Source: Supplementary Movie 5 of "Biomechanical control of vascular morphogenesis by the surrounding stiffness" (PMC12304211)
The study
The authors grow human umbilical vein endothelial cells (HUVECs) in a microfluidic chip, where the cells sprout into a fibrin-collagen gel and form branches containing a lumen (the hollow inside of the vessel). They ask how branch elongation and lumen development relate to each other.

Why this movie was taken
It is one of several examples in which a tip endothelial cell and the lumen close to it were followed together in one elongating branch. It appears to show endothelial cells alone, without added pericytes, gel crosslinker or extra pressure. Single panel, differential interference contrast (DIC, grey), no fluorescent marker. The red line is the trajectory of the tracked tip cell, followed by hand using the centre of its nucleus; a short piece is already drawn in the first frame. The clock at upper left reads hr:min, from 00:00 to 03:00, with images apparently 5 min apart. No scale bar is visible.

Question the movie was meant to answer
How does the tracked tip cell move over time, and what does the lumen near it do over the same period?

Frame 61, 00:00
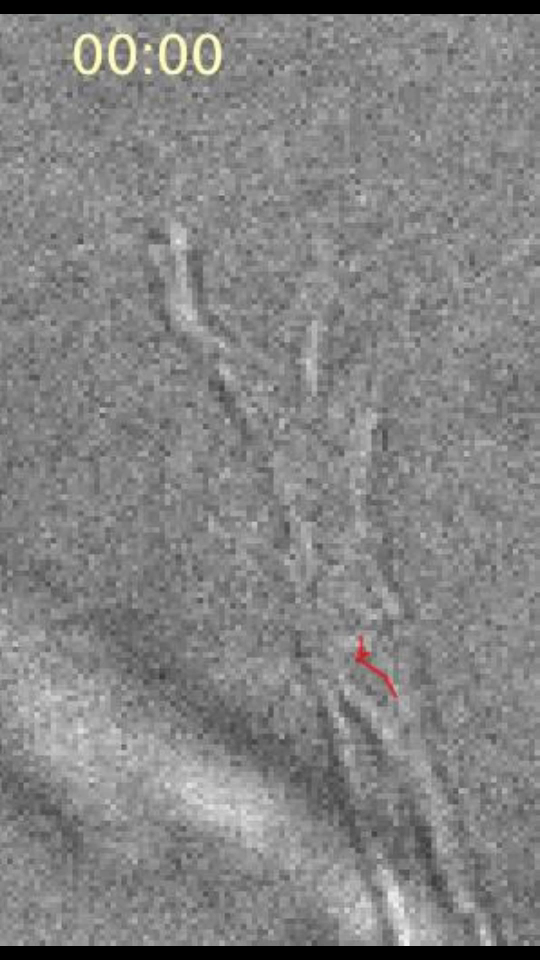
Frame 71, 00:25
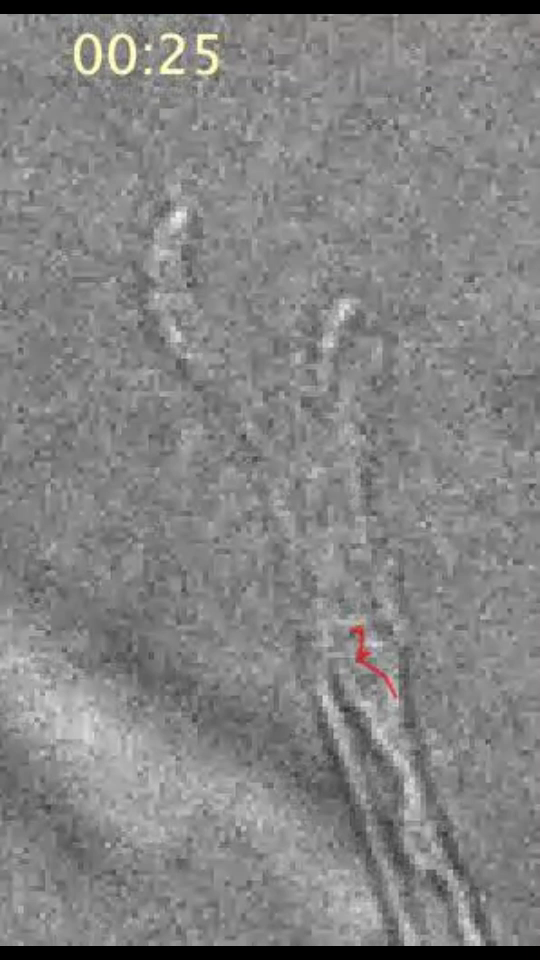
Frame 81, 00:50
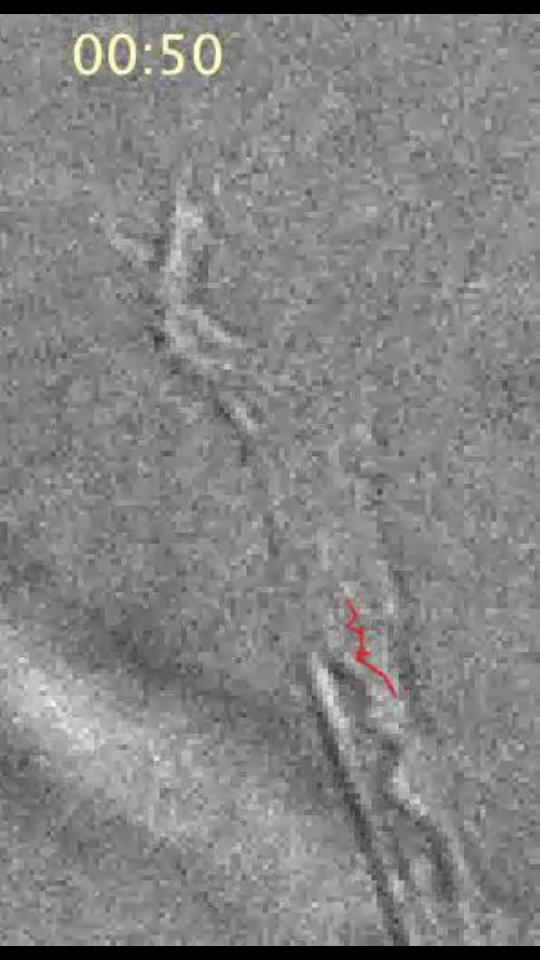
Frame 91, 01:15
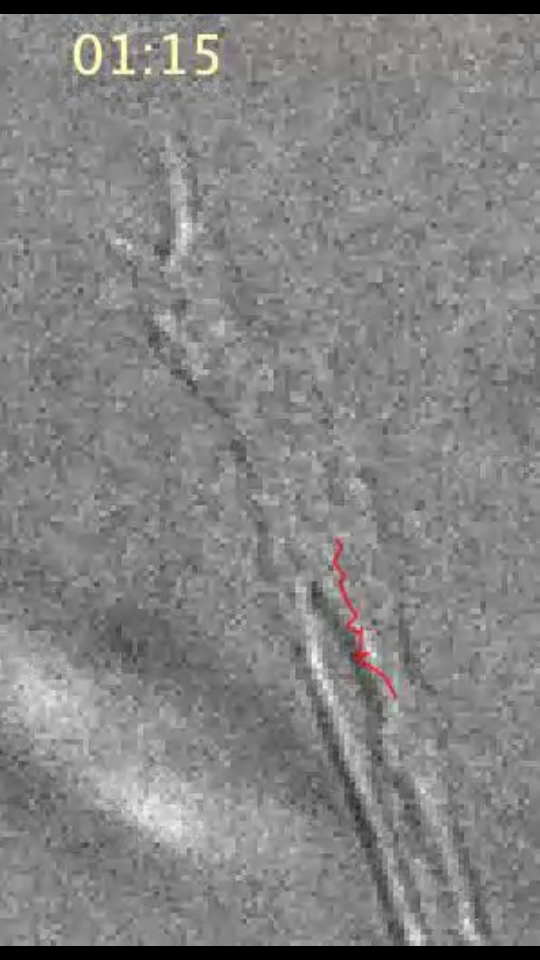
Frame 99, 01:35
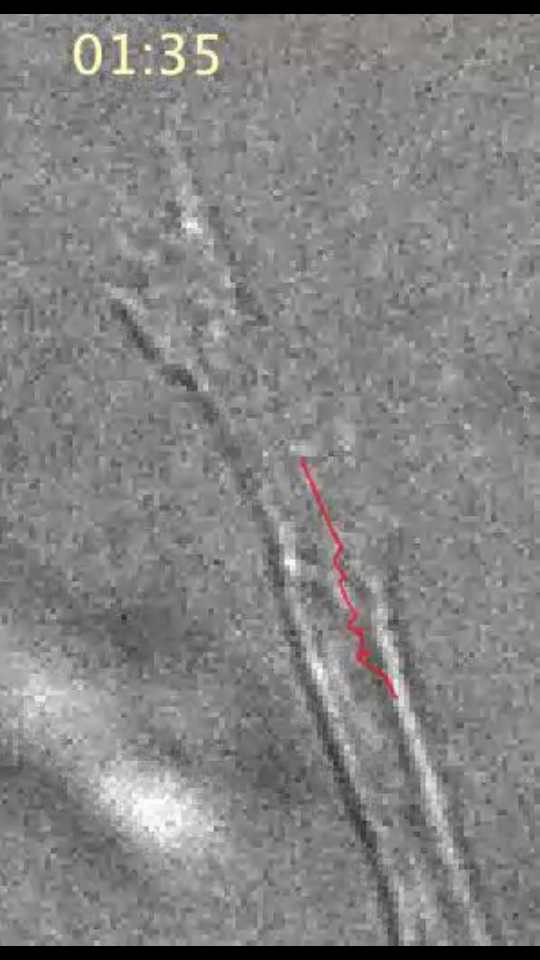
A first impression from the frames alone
The nucleus moves up into a front that is already in place; the branch end itself gains little or no net ground in 3 h. Seen: at 00:00 the longest process already reaches about as far into the gel as the dense front process at 02:35-03:00, apart from fine, faint extensions that come and go. Over the same period the nucleus closes much of its distance to that end, then slips back. Inference: most of the tracked movement is relocation of the cell body inside territory claimed earlier, not elongation of the branch. This gives a rival explanation for the late reversal: the nucleus may have run out of spread, anchored front to move into, with or without a restraining lumen. It also means nuclear speed and branch elongation speed should not be treated as the same quantity. The notes say protrusion and body are uncoupled late, but the whole movie suggests it throughout.

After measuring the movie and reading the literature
Cell nucleus catches up; branch end barely moves
In one growing vessel branch (1 of the 5 movies checked) the tracked cell nucleus moved about 33 micrometres forward before slipping back, while the far end of the branch gained only about 0 to 7, so here the nuclear track overstates how much the branch lengthened.

First, what failed. The first reader's rival cause for the late reversal, that the nucleus ran out of spread front, did not survive a test. In Movie 5 the gap from nucleus to branch end does not predict the next 30 min of advance (rho 0.02 to 0.08), and the nucleus was slow at the start, when the gap was largest. In Movie 6 the relation is opposite (about -0.66). In Movie 4 the nucleus stalled at a gap no shorter than while moving; only Movie 7 gave a positive value, with a gap that hardly changed. Windows overlap, so these are descriptive. The decisive check on the end itself, membrane-labelled z-stacks, cannot be run on this file.

What is seen, in one branch, is this. The nucleus advanced 316 px by about 160 min and then slipped back, agreeing with the published trace of 32-33 um falling to 24 (Supplementary Fig. 3c). The longest process already ended at y about 205-215 at time zero. Thin extensions reached y about 100-130 and withdrew, and the dense final front lies at y about 200-225. The noisy automated edge gives +36 to +72 px. The end thus gained 0-7 um while the nucleus gained 33 at its peak. Drift looks small, but a fixed optical pattern could mimic that.

The front was not simply waiting. Two right-hand processes shortened early, a web edge formed at 60-70 min and a broad arc replaced them by 155-180 min. The full-width part of the branch did advance, into a length that one process had reached before.

How general is it? A stationary end appears in none of four other movies. The nucleus clearly outran an advancing end in one (Movie 6); Movie 4 is undecided because its front gain ranges from 64 to 228 px with threshold; in Movies 7 and 11 the end kept pace or led. So the two speeds can differ over 3 h in single branches, and no wider claim holds.

The cause of the reversal is untested here. The authors' lumen explanation has experimental support from pressure loading and release, and the lumen-bounding arc forms just before reversal. Which cell owns the distal processes is unknown.

The stationary end is visible but not plotted in Supplementary Fig. 3c; branch tips were tracked beside nuclei in the pressure study. The nearest paper opened, PMC12702683, plots nucleus and protrusion end separately in zebrafish tip cells. What is left is a measurement caution for nuclear tracks read as branch elongation: real, ordinary, low interest.

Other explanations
1. Lumen expansion restrains the tip cell (authors' reading). For: proximal lumen area rises before deceleration in this branch; lumen change differs between 11 decelerating and 11 non-decelerating cells (Fig. 1h,i); pressure loading slows nuclei and retracts tips, and release restores them (Fig. 3). Limit: I did not segment the lumen; here the lumen-bounding arc (155 min) and the shortest gap coincide. About 60% for the reversal; it does not conflict with a stationary end.
2. The end advanced out of the focal plane. For: faint processes are near noise, and the automated trend (+67 px) exceeds the dense-front reading. Against: dense front is sharp at 155-180 min. About 15%. The decisive test, membrane-labelled z-stacks, cannot be run on this file.
3. Distal processes belong to another cell. For: several processes, overlapping borders; U-turns and overtaking in aortic sprouts (PMC6594931); final gap of 16 um lies below the paper's 58-205 um nucleus-to-front range. No direct evidence. About 30%, compatible with the main observation but would change 'the same cell moving into its own process'.
4. Drift or wrong hand tracking, about 5%. The match to the published trace is not independent, being the same tracking.

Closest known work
PMC12702683 (passages and Fig. 1E legend opened, figure not seen): in zebrafish cerebral sprouts it plots distance to the target separately for the tip-cell nucleus and for the distal edge of its protrusion; protrusions extend and retract while nuclei are slower. Same: nucleus and process end treated as two quantities. Different: in vivo, Cxcr4a guidance, no lumen question. Left as new: only this HUVEC lumen-forming branch as an example, and that its plotted nuclear advance is not matched by its end.
PMC6594931 (passages opened): nuclear tracking, U-turns and overtaking in aortic sprouts. Different: 36 h, non-lumenised region; process length not compared in the passages read.
PMC9098626 (abstract only): intraluminal pressure inhibits elongation of injured vessels.
PMC6946139 (abstract only): growing and retracting protrusions in sprouts.
PMC7480866 (abstract only): model of protrude, anchor, pull body forward.

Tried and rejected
Gap-predicts-stall: tested in 4 movies and not supported. My earlier statement that Movie 4 repeats the lag is withdrawn: its front gain depends on threshold. My earlier comparison of short gaps in decelerating cells with a long gap in Movie 6 is also withdrawn, since Movie 4's gap did not shorten before the stall. First edge detector failed at the frame border, replaced; it still drops out in some images (in a check three were replaced by neighbouring values). Automated front failed in Movie 11 because of static fibres. The detector does find elongation in Movies 6 and 7, so it can register it. In a check nuclear position in the other movies is the topmost point of the red line, which hides backward steps. Lumen front not segmented. Two literature searches showed no paper testing gap against lumen; titles and abstracts only.

